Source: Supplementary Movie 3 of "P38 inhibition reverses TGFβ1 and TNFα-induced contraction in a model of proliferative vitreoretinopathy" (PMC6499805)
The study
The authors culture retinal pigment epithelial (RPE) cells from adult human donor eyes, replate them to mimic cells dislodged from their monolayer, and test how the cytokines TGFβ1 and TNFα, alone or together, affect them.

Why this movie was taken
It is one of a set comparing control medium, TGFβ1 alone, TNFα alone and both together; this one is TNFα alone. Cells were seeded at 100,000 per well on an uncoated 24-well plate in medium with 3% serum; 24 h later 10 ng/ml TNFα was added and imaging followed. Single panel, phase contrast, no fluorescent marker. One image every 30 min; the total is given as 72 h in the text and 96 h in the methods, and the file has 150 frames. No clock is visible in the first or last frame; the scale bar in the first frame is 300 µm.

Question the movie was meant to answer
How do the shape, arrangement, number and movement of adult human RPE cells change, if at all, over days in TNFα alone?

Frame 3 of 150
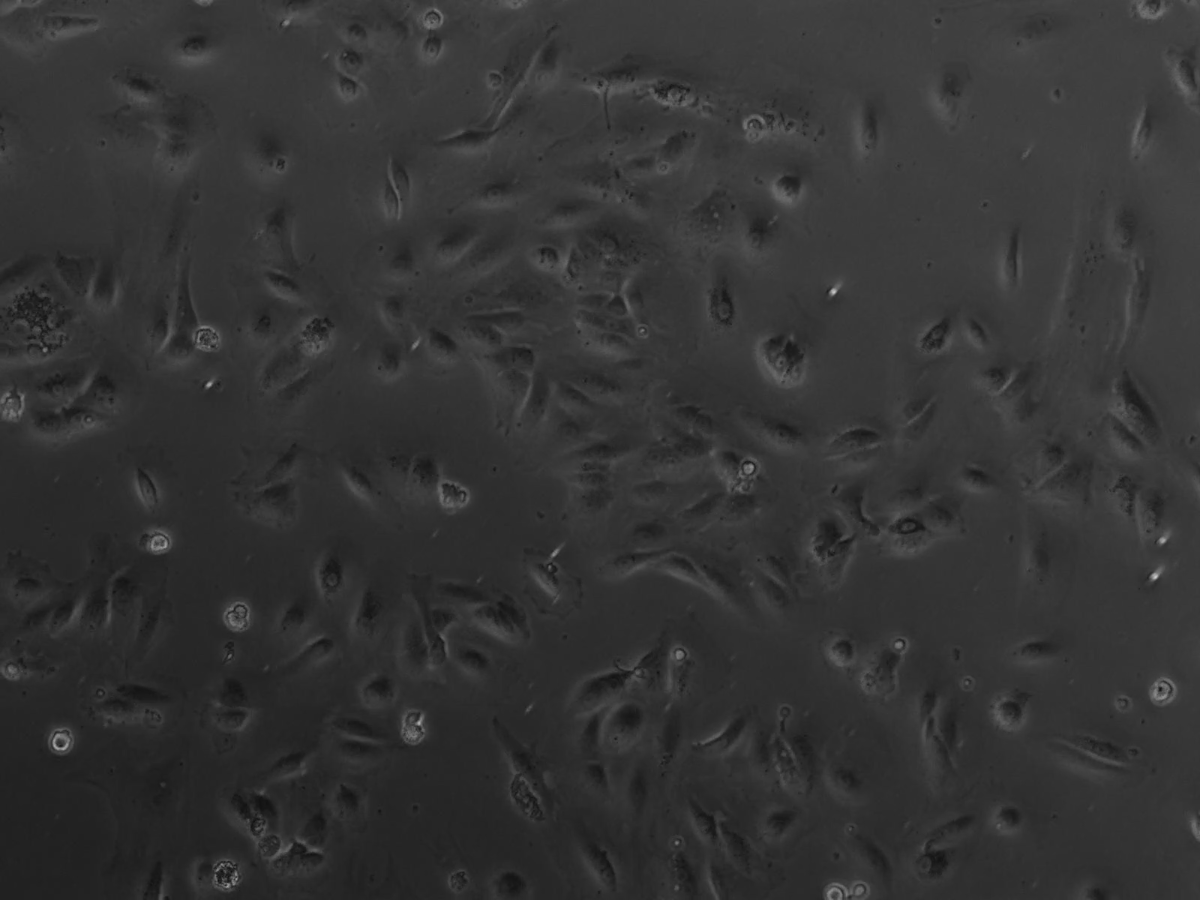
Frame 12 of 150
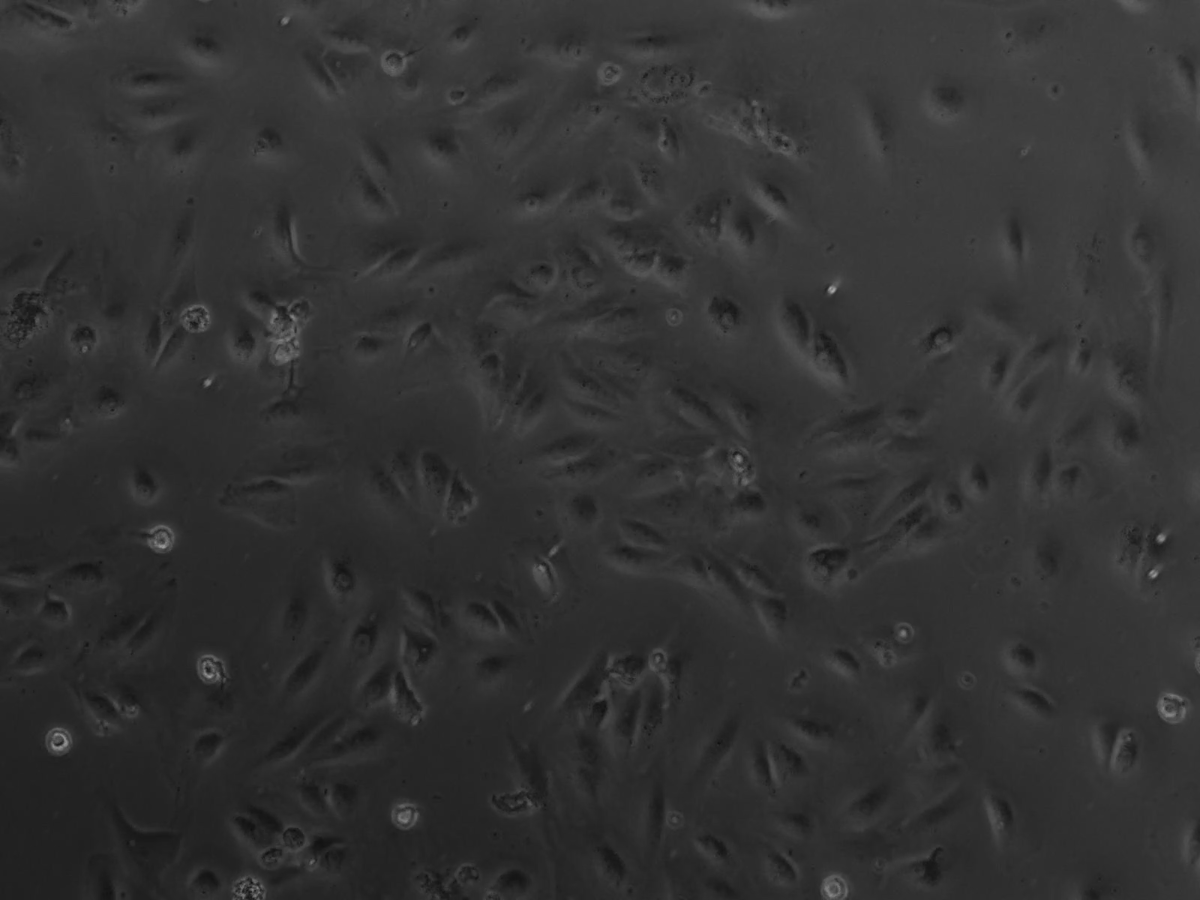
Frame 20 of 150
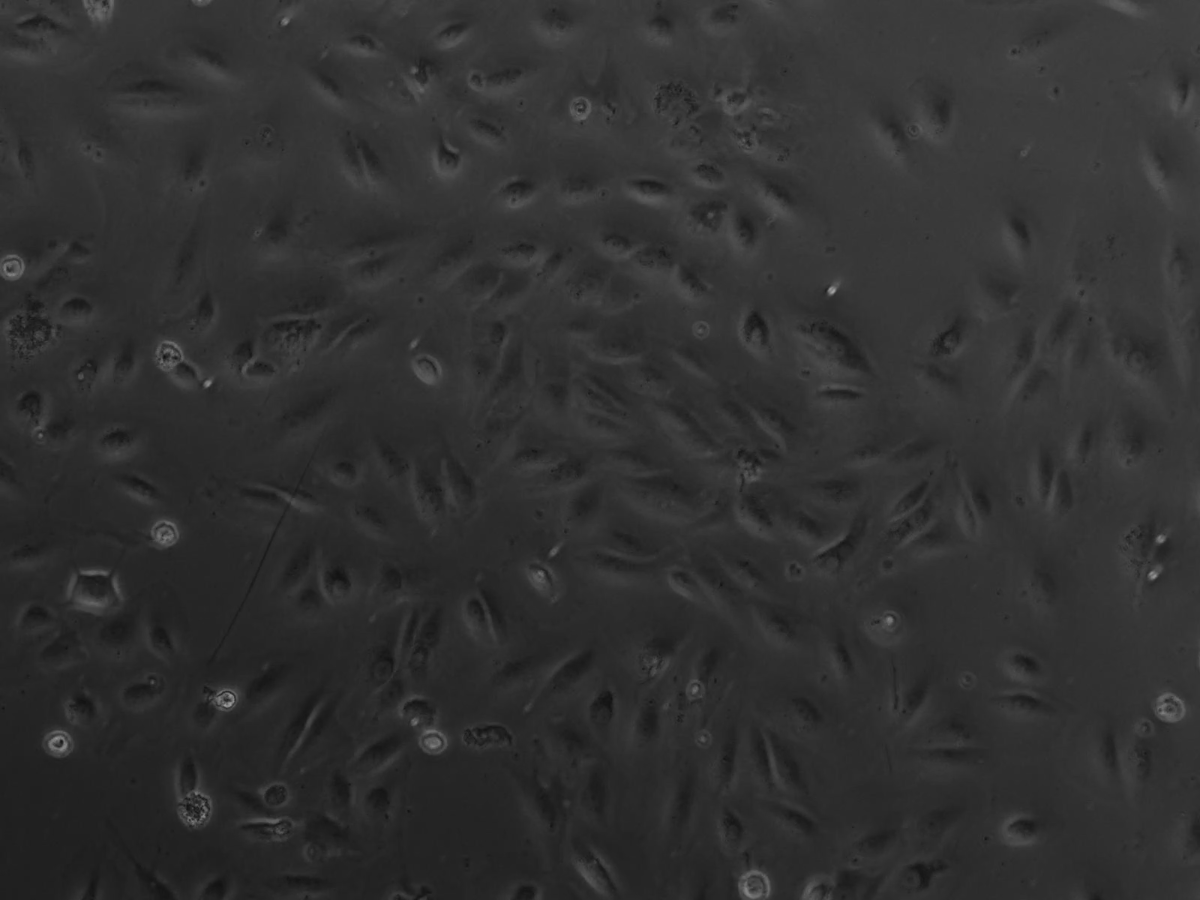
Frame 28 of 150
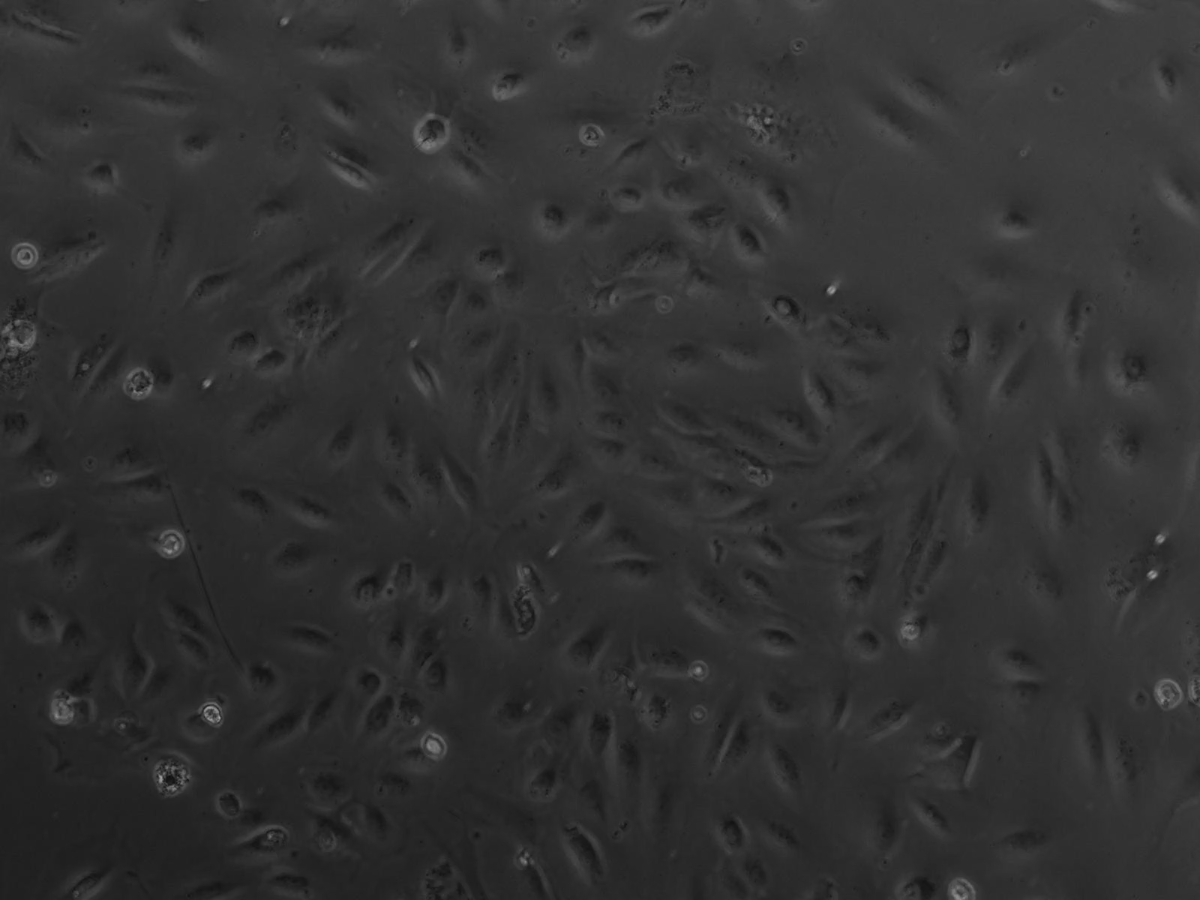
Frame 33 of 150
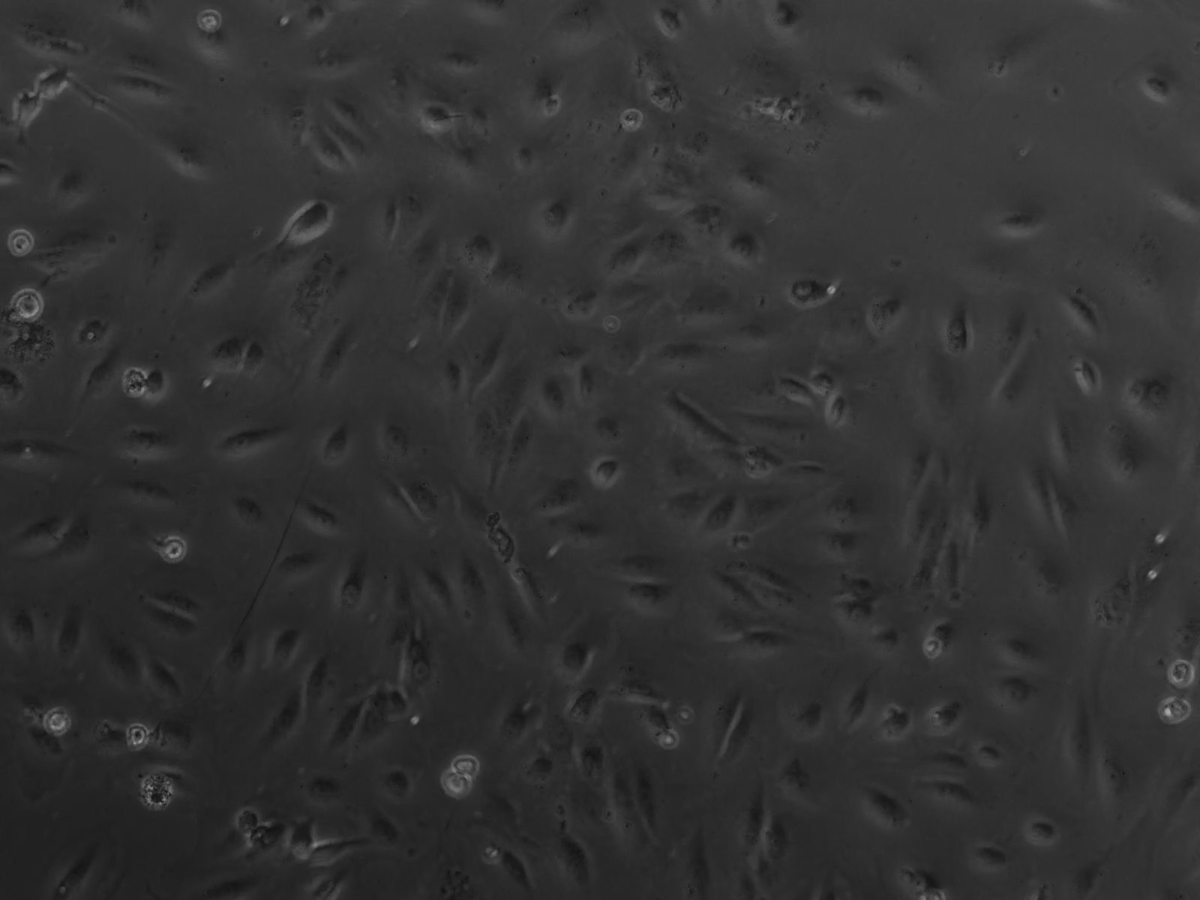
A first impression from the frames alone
One unspread round cell seems to last the whole movie, nearly stationary for about 35 h and then carried. Joining positions across the close-ups gives a plausible single round, refractile cell from about frame 3 to 149. Its net shift is only about 45 µm over the first 34 h or so. Between about frames 72 and 113 it moves roughly 300 µm toward the left and lower edge, then partly reverses. It never spreads. The switch comes while spindle alignment is rising, so the cell may act as a passive tracer of when local streams begin to transport material, or of when it lost a last tether (a short process is visible early). The notes treat carriage as general and do not describe this switch. Distances are rough readings from contact sheets, and identity between sampled frames is inferred.

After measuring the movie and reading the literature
Round cell stays put, then neighbours haul it
One round cell that never flattened kept to one spot for about 35 hours, first nearly still and then jittering, and was then shifted about a third of a millimetre while in contact with one neighbouring spindle cell after another.

What cannot be tested here comes first. The movie has no viability dye, no beads and no cutting of strands, so whether this cell is dead, and what set it moving, is inference from one cell.

The observation itself holds. Bright round cells that never flatten are common in these cultures. One linked track follows the reader's cell through 148 of 149 usable frames, and its difficult passages were checked by eye; fixed specks rule out stage drift. Its history has three phases. To about frame 40 it is held, with steps of about 7 µm per half hour. Its steps then double, but its net shift by frame 72 is still only 46 µm. From about 77 it makes a directed run: net displacement between 72 and 113 is 297 µm, and it goes on down to 119 before wandering. A real partial reversal is not seen. The run is long against its own shuffled steps (p=0.0017), though the cell was picked for its pattern.

What moved it? In the pictures it swings past a small spindle at 40-43, parts at 73 from a dark strand that stays behind, and then meets, rides or lies against several spindles in turn. Its steps match nearby texture (r=0.68) more than texture further off (0.48, 0.26), and a pasted dummy gives only 0.15-0.25. Motion with near neighbours is general: 16 of 16 other round tracks over four movies show it, five of them in this movie (r 0.32-0.88).

Several results narrow the story. Near flow falls short of the cell's own travel, and flow further off also matches over 3 h, so a wider stream is not excluded; alignment, however, does not predict step size. Round cells as a group speed up in this movie from 19.8 to about 28-32 µm/h, so the loosening at frame 40 need not be a private release. None of the four other long tracks in this movie makes such a run, and five of 30 in the other three do. The tether reading is therefore weak, and nothing points to TNFα as the cause.

The parts of the paper read, with Figs 1-3 and the supplementary text, do not mention it. The nearest opened paper has astrocytes gathering dead cells by contact (PMC3312890). What is left is one clear example, among migrating RPE cells, of a parked cell becoming cargo. A viability dye, inert beads and cutting of such strands would decide the cause.

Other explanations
1. A wide stream switches on (first reader). For: local alignment rises from about 0.2 to 0.6, the run follows the spindle axis (about 83-97 degrees, frames 81-111), 3 h sums of far flow correlate 0.43. Against: frame-by-frame far correlation over 77-118 is 0.19 (p=0.09); alignment does not predict step size (r=0.15; -0.13 after frame 76). 20% as main driver; it may set direction.
2. The cell's own motility. For: it out-travels the measured near flow. Against: no spreading or leading edge seen; it moves with cells it touches. 10%.
3. Identity swap. Against: continuous track, hard parts checked by eye. 3% before frame 134; 10% after.
4. Drift or medium flow. Against: fixed specks hold still. 2%.
5. A selected chance path among many carried cells. For: 5 of 34 other long tracks also pass the uncorrected long-run test, where chance gives about 2, and 0 of 4 others in this movie do; round cells speed up in general here. 40% that the two-state pattern, real in this cell, has no special cause.

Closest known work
Nearest opened: PMC3312890 (passages). In scratched neural cultures astrocyte processes adhere to dead cells and gather them toward the cell body. Same: cells that are not professional phagocytes move whole dead cells by contact. Differs: the astrocytes do not migrate and go on to engulf. Left as new: one unspread cell among migrating human RPE spindles, parked for about 35 h and then in contact with several carriers in turn.
PMC12528690 (passages): dying adherent cells leave membrane footprints. Possible match for the strand left at frame 73; there the remnant forms during labelled induced apoptosis.
PMC6364505 (search opening only): Dictyostelium cells carry particles by unspecific adhesion.
PMC3728300 (search opening only): CD14 lets non-myeloid cells tether apoptotic cells.

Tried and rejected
Simple tracker lost the cell at frame 103 and was replaced. Alignment as predictor of step size: no relation. Leakage of the cell's own motion into the flow: tested with pasted cells, too small for the index cell. A four-movie run returned nothing; it was rerun in two parts. A long run as a general feature of round cells in TNFα: came out against, 0 of 4 others. Group speed of round cells rises in TNFα (19.8 to 30.6 µm/h), drifts in control (17.7 to 15.4) and TGFβ1 (25.9 to 30.1) and falls with both (32.1 to 22.7); one well each, so no treatment effect is claimed.

